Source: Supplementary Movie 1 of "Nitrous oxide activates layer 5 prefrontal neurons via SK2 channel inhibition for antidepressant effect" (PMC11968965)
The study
The authors use two-photon calcium imaging through a cranial window in awake, head-restrained mice, some exposed to chronic stress, to study how nitrous oxide, a candidate rapid antidepressant, affects cells and circuits of the cingulate cortex (Cg1).

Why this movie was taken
It belongs to the basic description of deep-layer (layer 5) neurons under room air (wakefulness) and under 50% inhaled nitrous oxide, given by nose cone. The text cites it with the Cg1 recordings, in which excitatory neurons express the calcium sensor GCaMP6f under CaMK2 control (greyscale, brighter when calcium rises). One panel; printed labels give the condition ("Wakefulness") and depth (536 microns). The paper's recordings were 2-min sessions at 2-4 frames per second, with nitrous oxide imaging after about 15-20 min of inhalation; the movie's own timing and scale are not given, nor is whether this mouse was stressed or a control. The "flixier" mark is from video-editing software.

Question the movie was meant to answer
Does the calcium activity of layer 5 neurons differ between room air and nitrous oxide, and if so, how?

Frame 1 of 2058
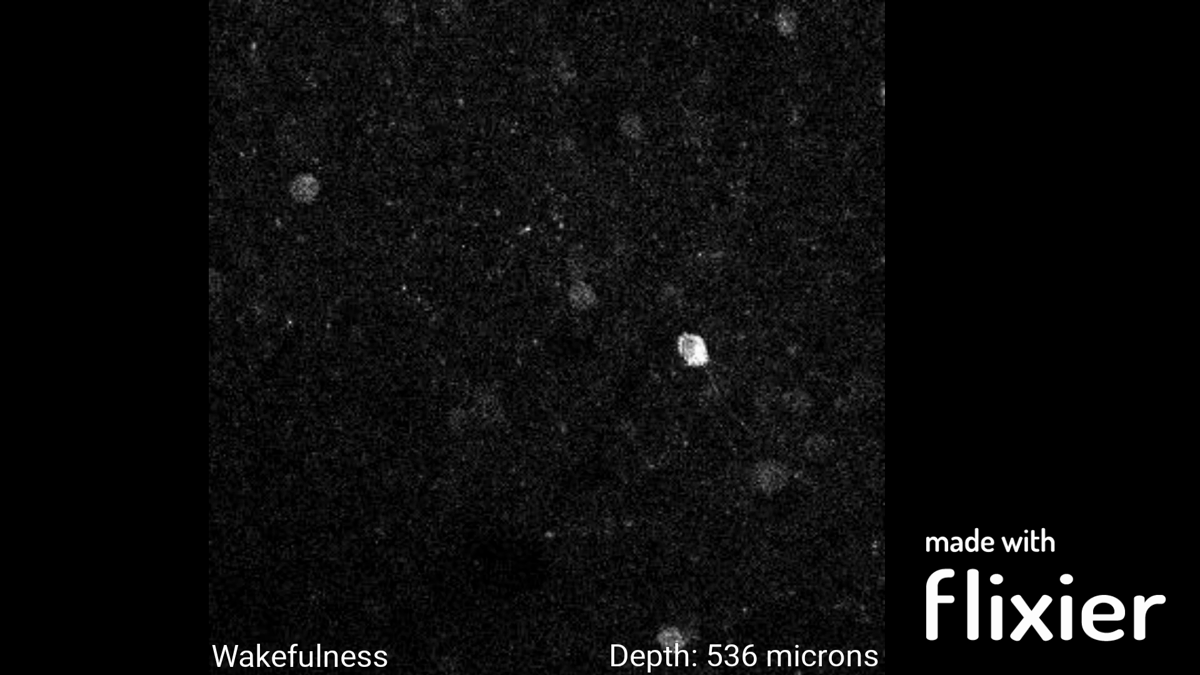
These are excitatory neurons of layer 5 in the cingulate cortex of an awake mouse, the deep cells that carry much of the cortex's output to subcortical targets and other cortical areas. When such a neuron fires, voltage-gated channels let calcium into the soma and dendrites; GCaMP6f binds it and brightens, then fades over hundreds of milliseconds as pumps clear the calcium. Brightness therefore tracks recent spiking, especially bursts, but also depends on how much sensor each cell expresses.

The experiment asks whether 50% nitrous oxide changes this activity. The gas is known to block NMDA receptors, which could reduce excitatory drive or, by weakening inhibitory interneurons, release these cells; it also affects some potassium channels.

Under room air, this moment looks sparse: one soma is strongly fluorescent, with a thin process leaving it, while a handful of others are barely above background. Its slightly dimmer interior fits a sensor largely kept out of the nucleus, as in a healthy cell. Small bright points between the somata are probably dendrites or axons crossing the focal plane. The bright neuron may be mid-transient or simply rich in sensor; only its changes over time can tell, and silent cells may be invisible here.

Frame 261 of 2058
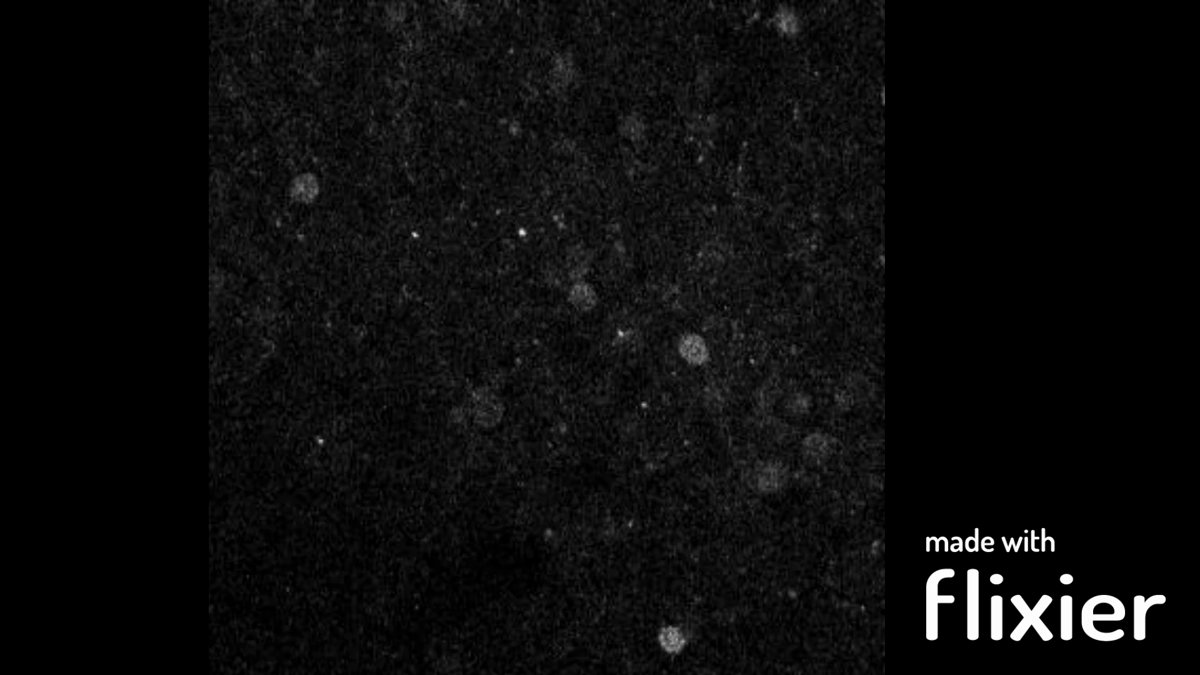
The bright layer 5 neuron was mid-transient at the start, which settles the earlier question: its signal falls by about a third, returns to its first level, then declines over the rest of the interval until the soma is only a little brighter than its neighbours. Its high starting brightness was therefore mostly calcium, not just abundant sensor. The second rise suggests renewed firing, probably a burst. The decline that follows lasts about 40 images, 10 to 20 seconds at the study's 2 to 4 images per second. That is far slower than a single GCaMP6f transient fades, so firing probably tapers rather than stops while pumps and exchangers clear the calcium. Neighbouring somata stay in place and in focus, so tissue movement is an unlikely cause.

Midway through, a neuron near the field edge brightens briefly, and just afterwards a cell cut by another edge lights up with two dendrites and fades, while most somata change little. Activity looks sparse and largely cell by cell. Isolated bright points also come and go; they are probably brief calcium rises in dendrites or axon boutons, though their parent cells cannot be traced. The condition label has disappeared, so continued room air is assumed, and this is the baseline for comparison with nitrous oxide.

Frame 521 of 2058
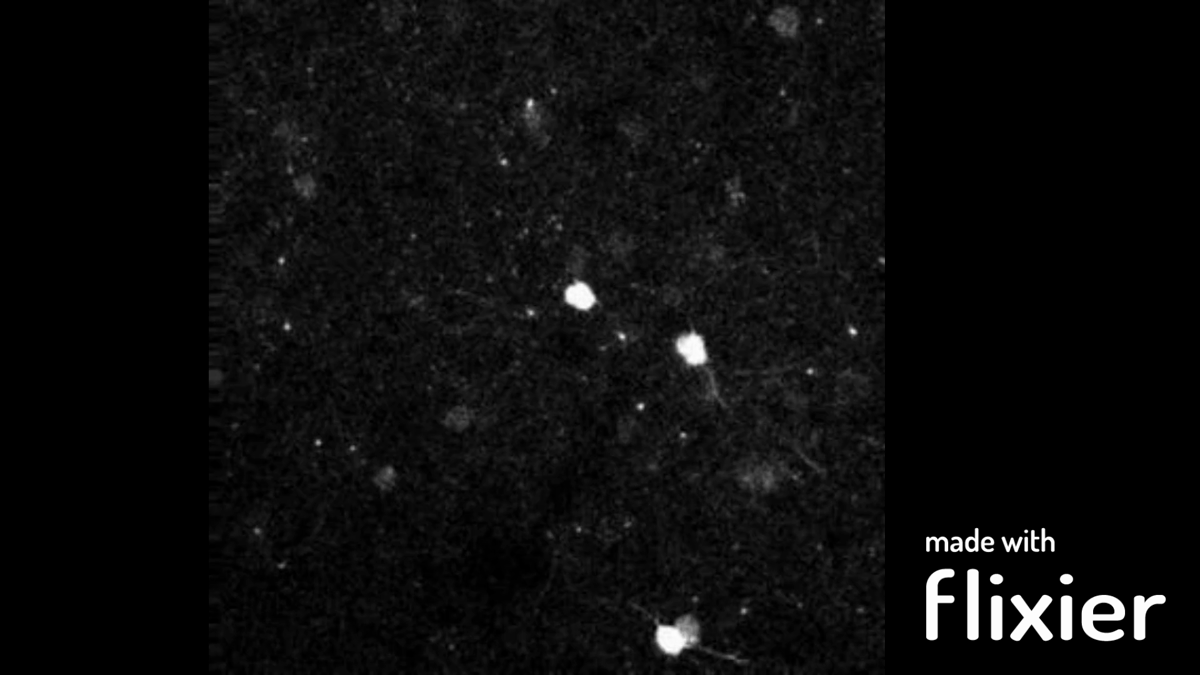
Several layer 5 neurons now fire in overlapping episodes, ending in a near-common event. The cells are quiet at first apart from small rises in a few of them. Then one neuron brightens strongly and fades back toward baseline, while the central neuron climbs in steps and stays bright to the end. Its neighbour rises and partly falls.

Late on, cells far apart join within about eight images, 2 to 4 seconds at the study's imaging rates. A soma near the field edge starts and saturates, its touching companion follows, the neighbour re-fires, and a small soma between the edge cell and the first neuron flares and fades. Two other somata rise weakly, and neurites light up across much of the field. The early onsets were staggered, but this late cluster suggests a shared input that different cells receive at different strengths. Local excitation could add to it, although the participants are scattered.

Neurites light up beside active somata, consistent with spikes propagating into dendrites and opening calcium channels there. Because GCaMP6f signals fade quickly, the sustained brightness probably reflects repeated firing. Some faint cells swap visibility, suggesting slight focal drift, but this cannot explain such large, cell-specific surges. Such coincident firing occurs before any nitrous oxide label.

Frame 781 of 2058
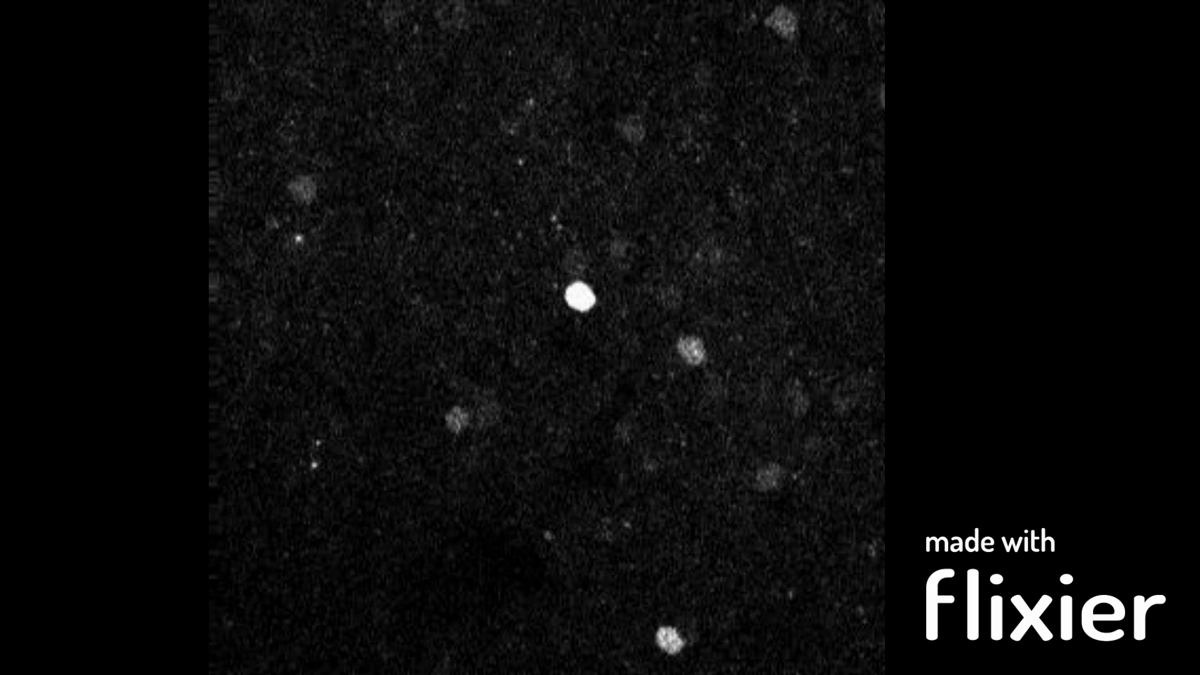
The shared episode winds down cell by cell, and the layer 5 neurons then go separate ways. The central neuron dims first, its neighbour follows, and the distant active cell holds near its peak longest before sinking slowly. This gradual, staggered loss probably reflects firing that tapers at different times in each cell, with calcium clearance outpacing new entry. The central neuron reverses while the others are still falling and climbs to its brightest level by the end, while its neighbour stays low and the distant cell continues to decline.

The neuron that opened the previous interval's activity, faint since then, fires a second strong episode during this climb and fades again. Its rise may reflect input shared with the central cell, but one coincidence cannot show a connection.

The neurites and bright points fade before the somata do. Thin processes have more membrane per volume and usually clear calcium faster, although a small focal shift could also remove them, since several faint somata change visibility too. The re-firing of one cell while its former partners remain low suggests loose, changing coactivity rather than a fixed synchronous group. No new condition label appears, so this is still presumed wakeful baseline.

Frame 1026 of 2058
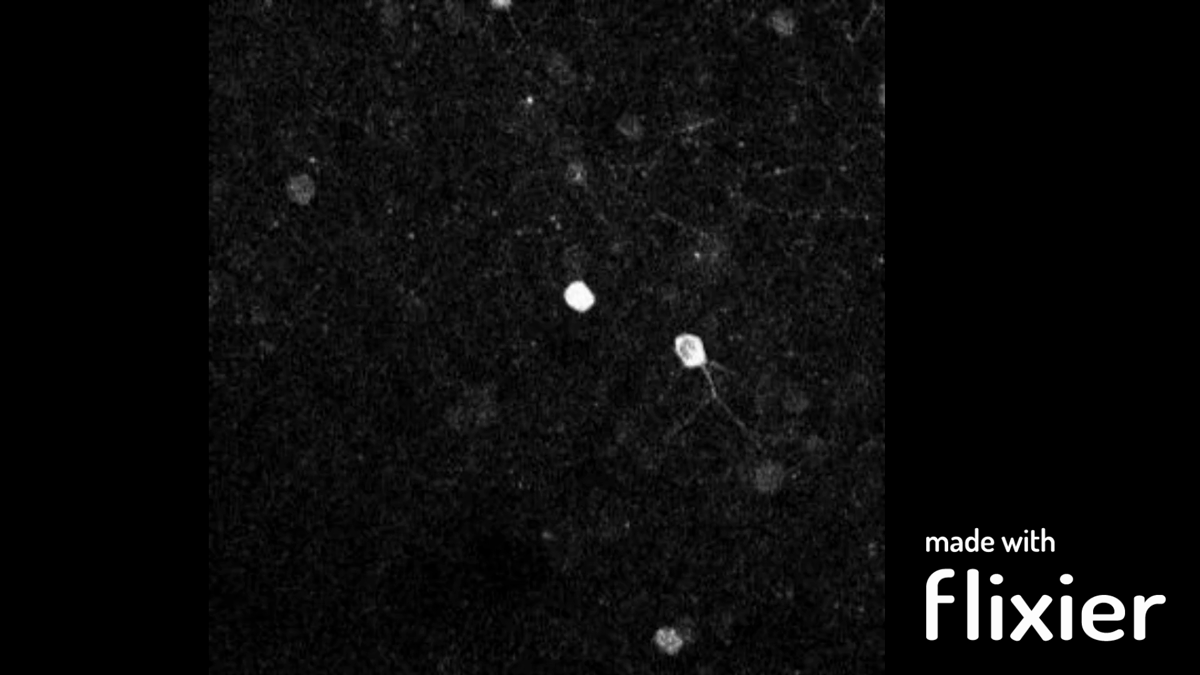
The neighbour of the central layer 5 neuron now fires in two separate episodes, a modest one and then a much stronger one. Its first rise fades to near its starting level. The second comes on abruptly at the end and lights a forked process along with the soma. This plane lies parallel to the brain surface, so these branches are probably basal dendrites, with calcium entering as spikes spread back into them. The darker centre of the bright soma again fits sensor excluded from the nucleus.

The central neuron dips slightly partway through and then recovers, probably through sustained or repeated firing, though clipping at its peak hides finer changes. It falls during the neighbour's first episode but is bright in the second, which supports loose coactivity.

Late on, a soma at the field edge brightens after fine neurites appear around it, and other neurites appear elsewhere, while most faint somata barely change. Activity thus recruits a few cells and their processes. With no new label, none of this can be tied to nitrous oxide.

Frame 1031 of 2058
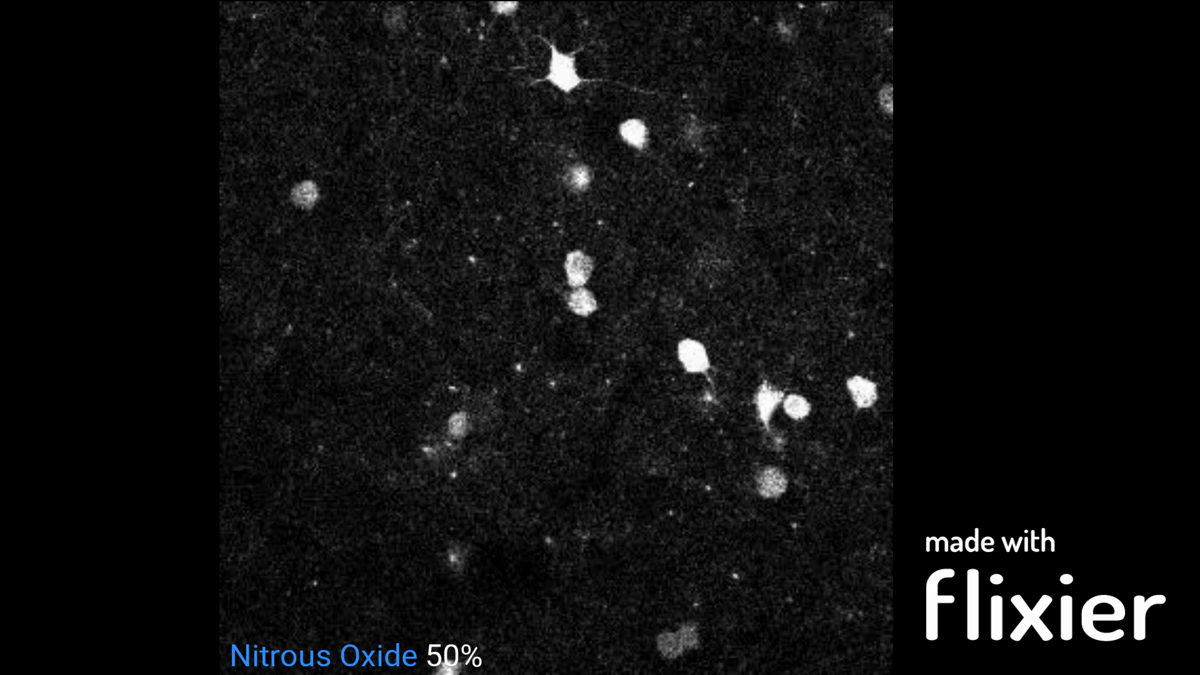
The layer 5 population is now seen under 50% nitrous oxide, and many more neurons carry high calcium signal at once. This is a cut to a separate recording, probably made after the minutes of inhalation used in the study, so the jump is not the drug's onset. The new label also supports reading the earlier frames as room air.

The field is the same, displaced by less than a soma's width: the central neuron, its neighbour and the distant soma can all be matched. The distant soma is brighter, a cell touching the central neuron is newly visible, and a multipolar cell with several dendrites, a round soma near it and a cluster beyond the neighbour shine where little or nothing stood out before. Relieved inhibition of these cells could explain this recruitment; in mouse prefrontal cortex another NMDA-receptor blocker, ketamine, suppresses somatostatin interneurons [PMC6946708].

However, the central neuron is dimmer, so the change is not uniform. The faint resting structures line up well with those under room air, so a large change of imaging plane is unlikely. The background is somewhat brighter, and stronger excitation could add a little to every cell but not produce such selective jumps. Brightness barely changes in these first few frames; whether these cells are firing or simply rich in sensor needs their fluctuations.

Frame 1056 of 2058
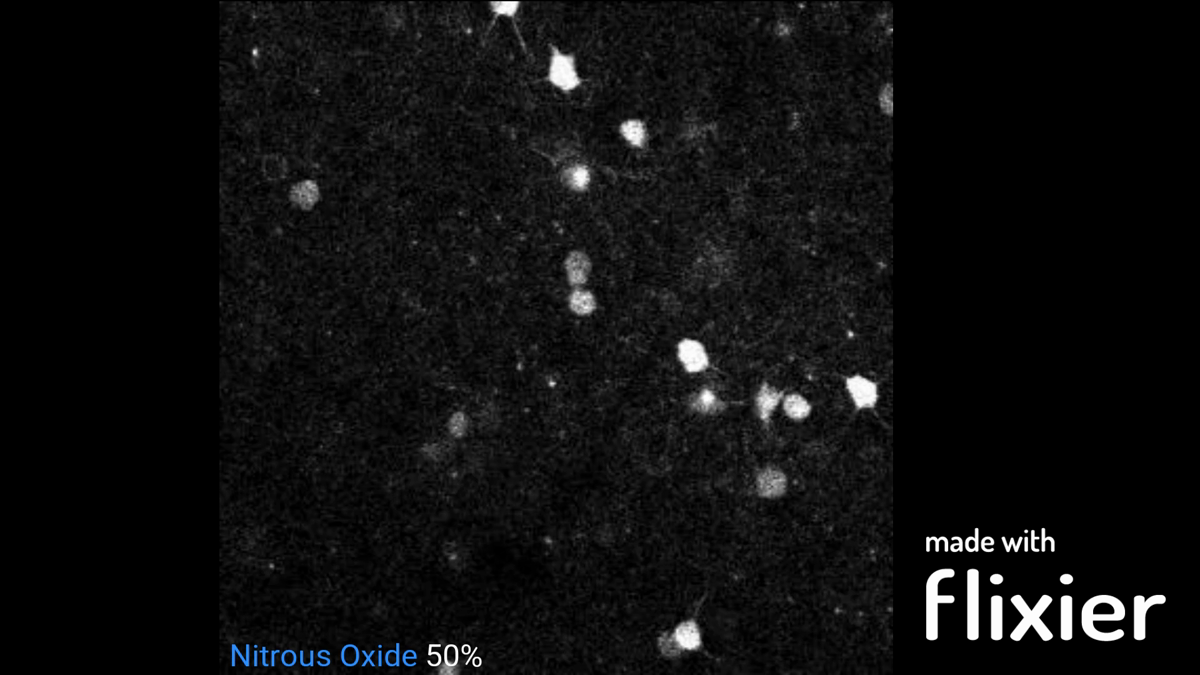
Under nitrous oxide, the layer 5 population is already turning over: some neurons raise their calcium within the same short window while others that opened the recording fade. A soma close beside the central cell's neighbour doubles its signal, one of a distant pair rises even more, and a cell cut by the field edge reveals two dendrites. A bright soma below the multipolar cell rises modestly with processes beside it. Fine neurites light up across the field at about the same time, then largely fade while these somata stay bright. That order fits spikes invading dendrites, whose calcium clears faster. Shared excitatory input, perhaps with weakened inhibition, could explain the near coincidence.

Meanwhile the central neuron, its touching partner, a round soma in the cluster and the cell opposite the cluster lose part of their signal. Their brightness at the start was therefore at least partly calcium, so many cells seem to have been active just before this recording began.

A focal shift may contribute, because the multipolar cell loses its dendrites and other fine points change. It does not easily explain the distant cell continuing to brighten while its partner stays dim, or the neurites fading afterward. Two or three saturated somata cannot be judged, because clipping hides their fluctuations.

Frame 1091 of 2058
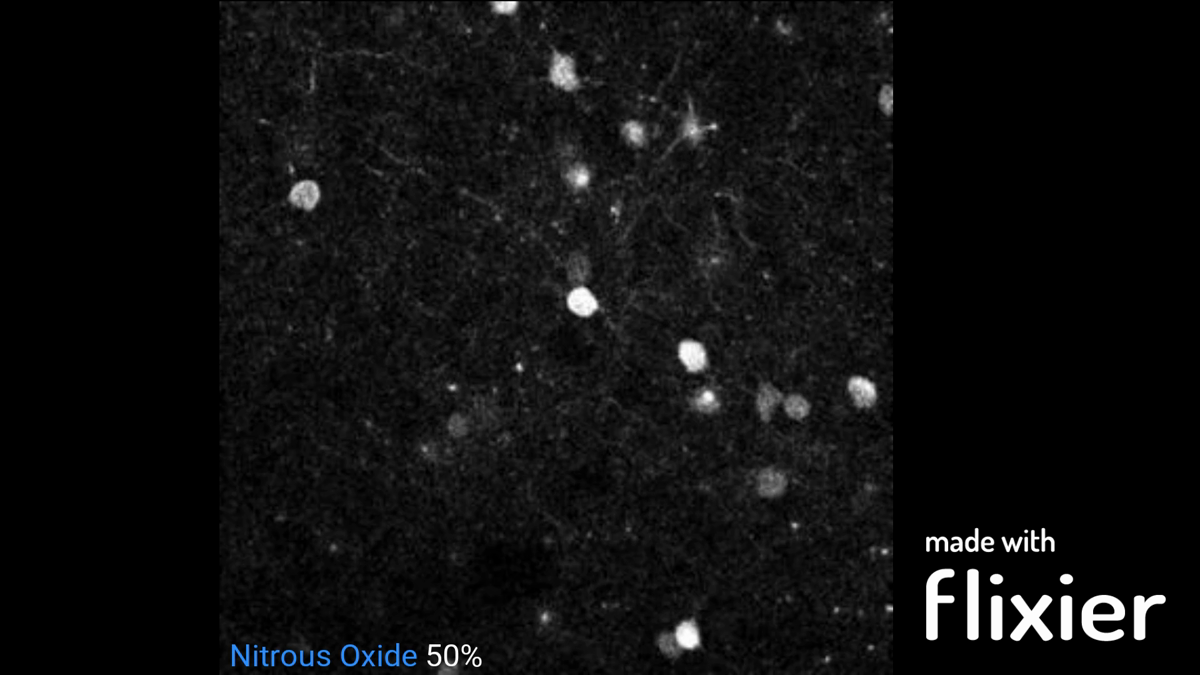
Under nitrous oxide, activity passes from one set of layer 5 neurons to another. The earlier group first dims slowly: the multipolar cell, the round soma near it, the cluster cells and a neuron near the field edge all fade, probably because firing tapers and calcium is pumped out. The lower of two touching central somata, the central neuron followed under room air, has been sinking too, then brightens abruptly to saturation and stays bright. Fine neurites and a star-shaped cell with several dendrites light up from the same moment, and the distant soma across the field follows within a few images. Near-coincident input to some cells could explain this second wave, with spikes or synaptic input driving calcium into dendrites.

A small focal shift may expose the star-shaped cell and neurites, but not the central surge, because its touching partner loses about half its signal before that surge ends. The two somata are in contact yet do opposite things, so the change belongs to the cell and not to the focal plane.

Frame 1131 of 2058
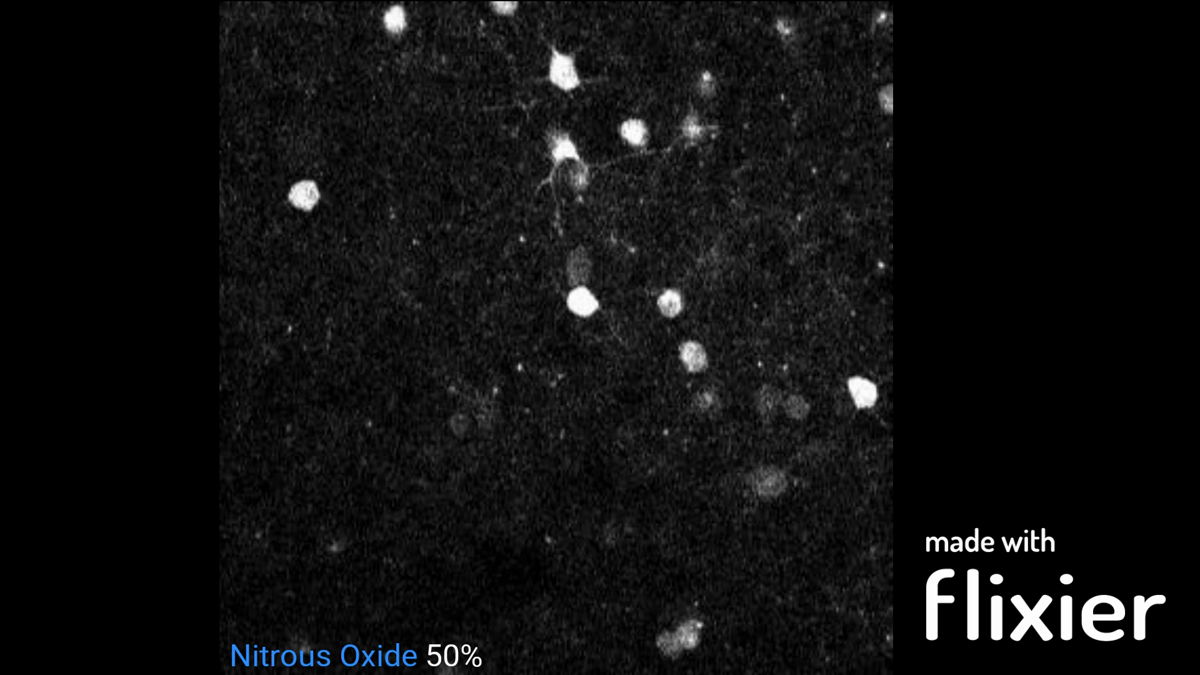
Under nitrous oxide, recruitment spreads: layer 5 neurons join one after another while the central soma stays bright, so this is not a single synchronous burst. A neuron near the field edge and the round soma near the multipolar cell brighten first. The central cell's touching partner rises only briefly. Next, the distant soma and the cell at the opposite edge surge, and a ring-shaped soma emerges beside the central pair, its dark nucleus fitting cytosolic sensor in a cell that had been silent. The multipolar cell surges last.

Another neuron brightens progressively just below the multipolar cell, then its branching dendrites appear, consistent with repeated spikes driving calcium into them. Meanwhile the cluster cells and the distant pair dim, and the earlier field-wide neurites vanish. A focal shift may contribute to those losses, but hardly explains the matched somata surging at different times. Weakened inhibition could permit such serial recruitment, though calcium signals alone cannot show it.

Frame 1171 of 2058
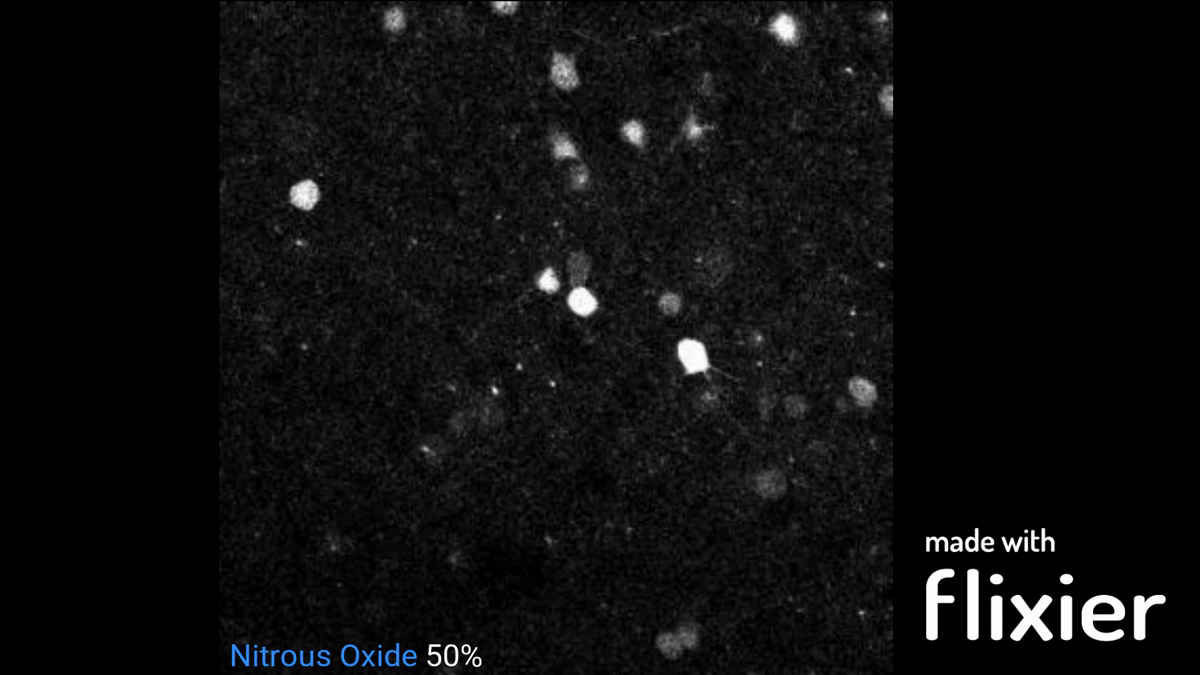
Under nitrous oxide, recruitment gives way to turnover: the layer 5 neurons that surged last now fade as others take over. The cell below the multipolar neuron loses its branching dendrites first, then its soma dims slowly, consistent with faster calcium clearance in thin processes, though a slight focal shift could hide them too. The multipolar cell, the ring-shaped soma and the cell at the far edge decline gradually, probably as firing tapers.

Meanwhile the central cell's neighbour, the neuron that was bright at the start of the room-air recording, reverses a slow decline and climbs in steps until it saturates, with a thin process beside it. A neuron near another field edge brightens progressively, with a curved neurite lighting up nearby. Late on, a previously invisible soma rises abruptly beside the central pair while the pair's dim member barely changes, favouring new firing over refocusing.

Opposite changes in nearby cells argue against a uniform rise in excitability. Local input and firing fatigue probably set each cell's turn, and similar turnover occurred in room air.

